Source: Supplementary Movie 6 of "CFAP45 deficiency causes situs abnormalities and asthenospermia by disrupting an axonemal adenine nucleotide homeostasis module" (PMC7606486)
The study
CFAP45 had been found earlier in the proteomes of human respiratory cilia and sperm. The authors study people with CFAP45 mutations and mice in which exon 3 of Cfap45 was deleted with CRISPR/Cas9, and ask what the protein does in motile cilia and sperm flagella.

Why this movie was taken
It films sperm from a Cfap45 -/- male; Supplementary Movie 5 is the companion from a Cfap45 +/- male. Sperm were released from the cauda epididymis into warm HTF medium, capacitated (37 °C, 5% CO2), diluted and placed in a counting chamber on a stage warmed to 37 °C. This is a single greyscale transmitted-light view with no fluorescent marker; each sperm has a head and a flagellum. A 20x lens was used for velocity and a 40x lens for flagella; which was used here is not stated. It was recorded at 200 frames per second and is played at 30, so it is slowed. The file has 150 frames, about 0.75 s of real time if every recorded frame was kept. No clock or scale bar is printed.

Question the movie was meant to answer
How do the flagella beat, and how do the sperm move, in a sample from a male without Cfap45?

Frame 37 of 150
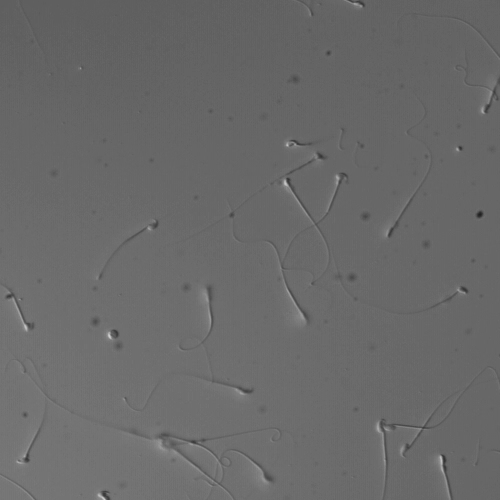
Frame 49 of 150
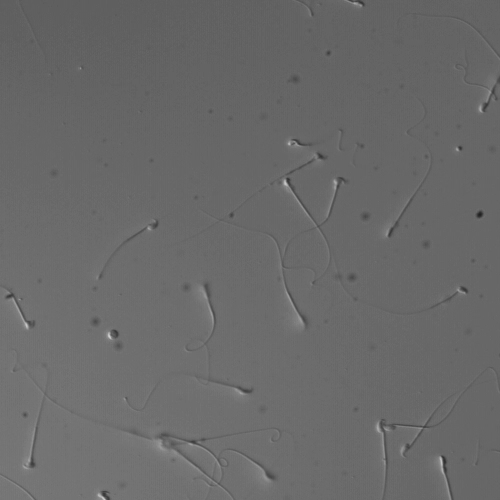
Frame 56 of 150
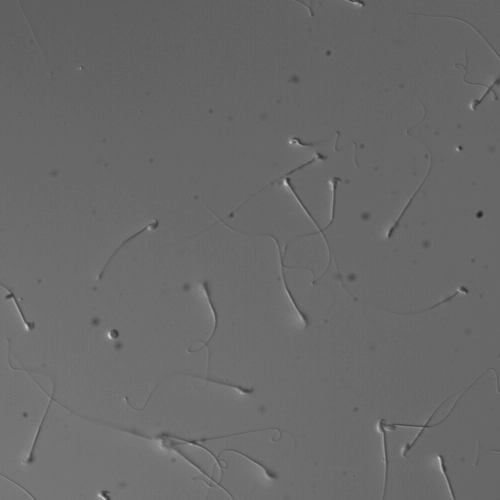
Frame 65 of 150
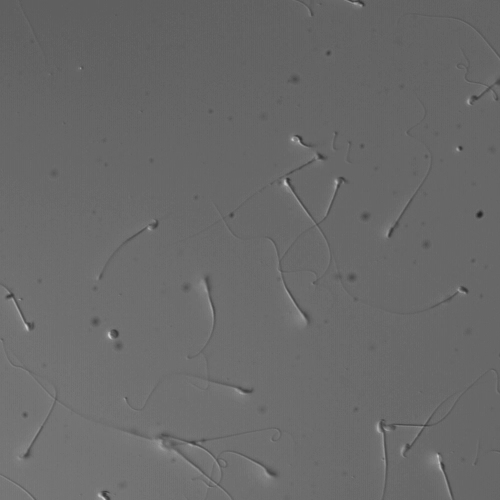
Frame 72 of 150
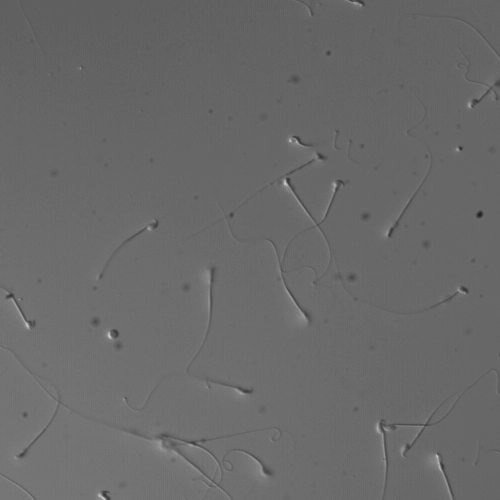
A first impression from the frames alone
Slow build or hold followed by fast release, in flagella with very different periods. The central cell keeps its looped pose nearly still around frames 43-60 and 111-137, then straightens most of its proximal arc around frames 64-76 and 141-147. The S-shaped cell gradually sharpens its outer bend over roughly 40 frames (about 49-89 and 98-137), then loses it in roughly 8 frames (about 39-47, 90-98, 137-145). The sperm beside the lower clump flattens slowly over about frames 1-60 and then re-bends by about frame 82, but only one such event is seen. The notes describe hold-and-release in the central cell only. The same sawtooth timing at about 1.5 Hz and about 4 Hz suggests a relaxation-type cycle, in which bending strain builds until dyneins switch or let go, rather than a normal waveform uniformly slowed. How this relates to CFAP45, for example through doublet stiffness or nucleotide supply to dynein, is a guess. The release in the central cell looks nearly simultaneous along the proximal arc, which would fit sudden loss of active force.

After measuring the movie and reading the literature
Slow bend, quick reset in mutant sperm tails
In two mouse sperm from a male lacking CFAP45 the tail bends slowly or holds a curve and then resets faster, but one of four sperm from a control male also holds a bend and then lets go, so the timing cannot be pinned on the missing protein.

The test that would settle the cause, curvature kymographs from many unobstructed sperm of both genotypes, could not be made: tracing failed where tails loop or cross, and there is one field per genotype.

A sperm tail can beat slowly in two ways: every part of the cycle may lengthen, or the tail may wait in one pose and then move on quickly. The first reader saw the second pattern in two sperm of a Cfap45 -/- male and proposed a relaxation cycle. The pattern is partly there; the cause is untested.

One cell repeats it. A kymograph through the outer tail of the S-shaped sperm is a sawtooth of about 49 frames, or 4 Hz: two complete slow legs (39 and 36 frames) and three fast ones (9-12). The slow leg decelerates. In the fast leg examined closely, the hook travels to the tip and leaves it, which looks like ordinary bend travel.

The central sperm holds its loop almost unchanged (4-frame correlation up to 0.99), then moves on, twice. The holds have opposite curvature, so they are halves of one beat near 1.4 Hz. In one release the loop, parked about 70 px from the head, reaches about 118 px by frame 76 (by eye): a stalled bend starts to travel while the proximal arc straightens. The head changes focus, so rolling may contribute. The clump cell shows one event. Two edge cells in the same field show no long holds.

In the heterozygous movie, one of four sperm keeps a strong proximal bend while its head swims on, then goes from 72 to -12 degrees in four frames. This counts against a mutant-only behaviour, but it is one event: the early hold was judged by eye, the bend declines gradually first, and its lab-frame correlation is lower than the mutant's. The other three beat without long holds, so a difference in how often or how long sperm dwell is still possible.

Contact is a real confounder. The S cell's head barely moves, its tail crosses two others, and at frames 94-96 it kinks at a particle on one.

The paper reports reduced bending, motility and velocity, and Fig. 4l draws tails with a stiff base and bent outer part; I found no beat timing. Hysteretic bend-triggered switching and slow adhered, hyperactivated beats are published. I judge this a slow, strongly bent beat with dwell and travel (about 55%), with contact the main rival (25%) and a CFAP45-specific switching change about 10%.

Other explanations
1. Contact or adhesion sets the timing (about 25%; strongest in the S cell). For: near-fixed head, tail crossing two other tails, and at f94-96 a kink at a dark particle on one of them; the central tail end stays over a neighbour's midpiece. Against: the S tail sweeps visibly throughout its slow leg, and the central head moves. No isolated mutant cell with the pattern was found to settle it.
2. CFAP45-specific relaxation cycle, by dynein nucleotide supply or doublet stiffness (about 10%). For: marked time asymmetry in 1 cell with repeats and a long hold in another; 3 of 4 control sperm lack long holds. Against: 1 of 4 control sperm holds and releases; the slow leg decelerates; two edge cells in the mutant field lack holds; mechanism untested.
3. Out-of-plane rolling that looks like straightening (about 10%, central cell only). Its head changes focus and appearance over f72-86.
4. Uniformly slowed sinusoidal beat: contradicted by the sawtooth in the S cell; not excluded formally for the central cell, with one beat filmed.
5. Dropped or repeated frames: no sign in background change, and cells are out of phase.

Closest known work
Nearest opened: PMC7606486 (source; opened): same movies, shape and speed defects; left over is only the uneven timing in 2 cells.
PMC10063217 (opened, passages): human sperm model with hysteretic switching at threshold curvature, giving hyperactivated waveforms; same general idea, theory, no Cfap45, no hold durations.
PMC4448887 (opened, passages): adhered hyperactivated human sperm beat slower, about one third with several frequencies; cites about 4 Hz monkey and 1.9 Hz shrew sperm. Slow beats are known; hold-release durations not seen in the passages.
PMC8159377 (opened, passages): head-tethered mouse sperm, variable cycle times, means about 7 Hz in WT and Crisp2 KO; no hold-release in passages read.
PMC4354980 (opened, passages): loosely tethered mouse sperm, attachment and rolling change behaviour; supports rivals 1 and 3, though one cell kept its beat frequency on detaching.
PMC10319328 (opened, passages): Cfap52 KO lowers CFAP45 and microtubule sliding; no beat timing.
PMC3854790 (opened, passages): Cris KO mouse sperm, bent midpiece, hyperactivation-like beat; shape, not timing.
PMC8048621 (opened, passages): review; lists work on Ca2+ and ADP effects on dynein switching in bull sperm, itself not read.
PMC5680276 (not opened; abstract): human sperm beat with temporal asymmetry from a second harmonic.
Left as new: slow/fast durations in one Cfap45 -/- cell and a two-sided hold in another.

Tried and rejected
Whole-flagellum tracing of the central cell failed at the loop crossing and the S-cell trace jumped to a crossing tail; so the curvature kymograph that the claim needs was not obtained. Control trace failed before f28. Columns x=255-260 in the S timing test were noisy, so no base-to-tip order is claimed. Box speed ratios are contaminated by neighbours (the S box catches the central head) and not used. Not run: tracing of the lower-left and bottom-right mutant cells, the same dwell measure on all control cells, and the human movies. The call budget is spent.

